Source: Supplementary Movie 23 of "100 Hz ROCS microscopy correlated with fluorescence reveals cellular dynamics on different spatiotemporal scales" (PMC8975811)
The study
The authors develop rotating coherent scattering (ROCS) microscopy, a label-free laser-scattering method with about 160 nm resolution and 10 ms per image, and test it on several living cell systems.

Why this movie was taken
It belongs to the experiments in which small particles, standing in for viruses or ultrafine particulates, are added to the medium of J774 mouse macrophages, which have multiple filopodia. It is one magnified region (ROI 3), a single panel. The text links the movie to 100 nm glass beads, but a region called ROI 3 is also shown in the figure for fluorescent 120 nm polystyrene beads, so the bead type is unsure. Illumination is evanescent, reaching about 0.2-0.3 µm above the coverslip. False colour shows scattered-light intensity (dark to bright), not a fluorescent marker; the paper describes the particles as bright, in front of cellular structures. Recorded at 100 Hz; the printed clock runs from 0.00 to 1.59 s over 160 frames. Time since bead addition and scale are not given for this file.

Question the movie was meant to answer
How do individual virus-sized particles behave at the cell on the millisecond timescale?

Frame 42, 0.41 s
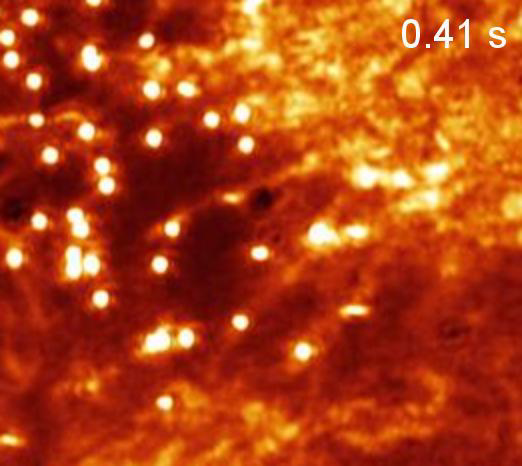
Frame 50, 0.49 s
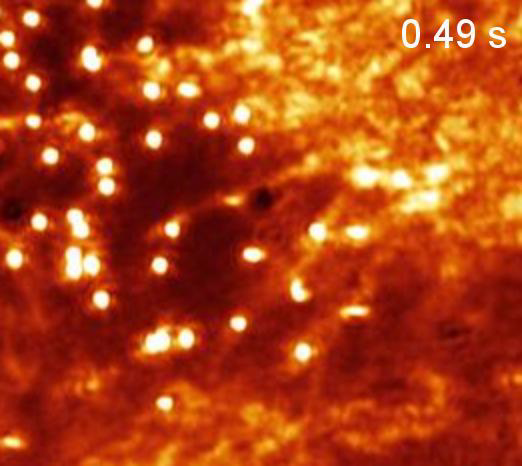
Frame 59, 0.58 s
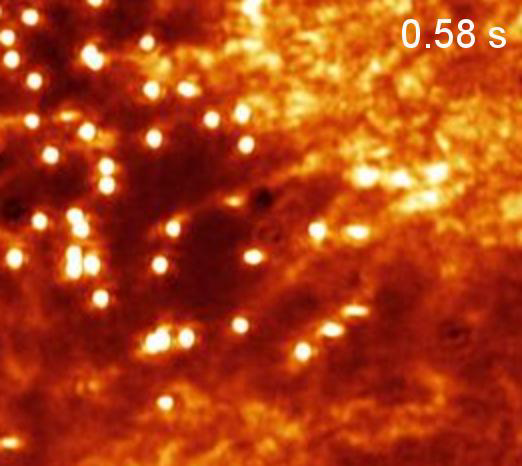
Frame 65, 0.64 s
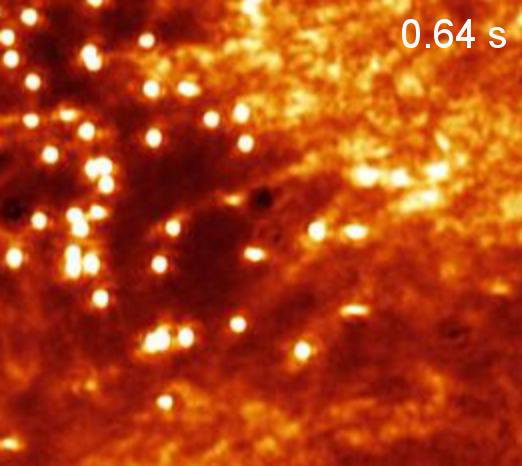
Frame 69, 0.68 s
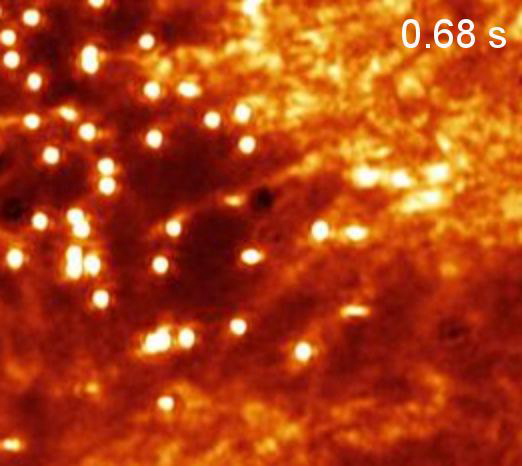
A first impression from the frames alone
The stepping bead changes scattering shape when it jumps. The notes report jumps near 0.39, 0.73 and 1.15 s. The close-ups add that shape changes with position: large and haloed before the first jump, flat and laterally elongated at about 0.40-0.68 s, round and haloed again at about 0.77-1.21 s, then flat at 1.27-1.31 s and variable afterwards. In an evanescent field, shape and brightness can change with height. The jumps may therefore be re-anchoring events that move the bead sideways and vertically together, such as rolling over several bonds or hopping between a membrane fold and glass. Coupling of the first two changes is visible, but the cause is inferred.

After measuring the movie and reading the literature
A hopping bead's light pattern changes shape
One virus-sized bead held at a macrophage moves in steps of about 80-150 nm, and its scattered-light image changes shape at three of the four main steps checked, but whether this reflects interference with nearby cell structure, a change in height, or both cannot be decided from this movie.

One bead beside a macrophage moves about 360 nm over the movie, in steps, and its image is not constant. I followed its bright core and, separately, its contour and halo. It starts nearly round, steps about 110 nm at frame 32 and becomes tall and haloed, steps about 145 nm at 39-43 and becomes flat, then moves about 105 nm at 72-77 and is round and haloed again. Independently found shape changes coincide with 3 of 4 main steps. Step and shape change correlate beyond every circular shift, but from few events.

Several measurements go against a strict link. The step at 115-119 has no shape change, the flip at 124-126 has no step, and smaller position changes at 46 and 66-67 lie within the flat state. The first reader's coupling therefore holds for the first two listed jumps and fails for the third. It is not general: in 22 of 27 other stepping beads the shape change at the largest step was not exceptional.

What is seen is a local change in one bead: static neighbours on the same frames keep their shape. Simple blur does not reproduce the displayed contours, and a second bead finds little support in contour area. What is untested is the cause. The movie is clipped and uncalibrated for height, and this bead has no fluorescence record.

My leading candidate, at about even odds, is interference between light from the bead and from nearby cell structure. The authors warn that ROCS images can be ill-formed below about 160 nm. In movie 25, three dim beads over the cell are near-round in fluorescence but more elongated in scattering in 13, 13 and 11 of 16 flashes; two brighter, stretched beads did not show this, and clipping makes them unreadable. Across 173 beads, elongation did not rise with cell background, which also counts against a simple version of this idea. Height change remains a fair rival at about 30%.

The bead's frame-to-frame jitter along x falls from about 25 nm to about 6 nm, resembling the tightening the paper reports over minutes, but in one bead whose shape changes could bias its position.

A practical warning: movies 22, 23 and 25 match frame for frame where compared, yet 22 and 25 print 50 ms per frame and 23 prints 10 ms. The flash every 10 frames fits the stated 2 Hz only at 50 ms. The "0.39, 0.73 and 1.15 s" times are probably about 1.9, 3.7 and 5.8 s, and the beads very likely 120 nm polystyrene. This is a small, mostly expected effect.

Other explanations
Height change or re-anchoring (about 30%; can co-occur with the above). For: halo and area change with 3 of 4 main steps; the 124-126 flip has no lateral step. Against: one step lacks a shape change, and light-dark display is clipped. Untested. Rolling: not testable on a sphere.
Second bead joining (about 5%). For: one-sided lobe. Against: flat-state area (224) is smaller than before and after (278, 272), no arrival seen in the frame montage. Not excluded by fluorescence.
Motion blur within exposure (about 5%). Along-x blur of a static bead narrows the 550 contour to 12.6 px at best-matching blur; the flat state is 17.4 px. Tested on display values only, not raw intensity.
Display, drift, uneven laser rotation or shared optical axis (about 10%). Against: neighbours unchanged on the same frames; strong elongation angles are scattered over 54 beads. For: most of the stretched beads seen in movie 25 lie horizontally.

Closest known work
Nearest: PMC8975811 (source, opened): same recording, bead fluctuation and binding tracked, ill-formed coherent images acknowledged; bead shape over time not analysed. Left as new: one bead's shape changes timed against its steps.
PMC4964612 (2016 ROCS paper, opened): interference between neighbouring scatterers deforms distances, and cell images carry speckle; no bead shape followed over steps.
PMC12100722 (opened): rotation restores round spots on glass and polarization can make donut spots; no cells.
PMC7221711 (opened): 100 nm polystyrene in evanescent light has tails and fringes; static, one direction.
Not opened, abstract only: PMC11544927 (3D tracking by interferometric scattering); PMC6107293 (influenza rolling).

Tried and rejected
Fixed neighbour as sole cause: the residual lobe is at about (262,254.5) in the flat state, (257,251) in frames 32-38, (260,249) late and (263,265) early, so it partly follows the bead. Common elongation axis: not found in movie 22. Elongation rising with cell background: not found. Strong all-bead coupling (median shape step 0.30 for steps >2 px) fell to 0.11 without enlarged contours and the target. Automatic fluorescence-shape comparison for all beads in movie 25: unusable because of clipping. Duplicate frames: none.

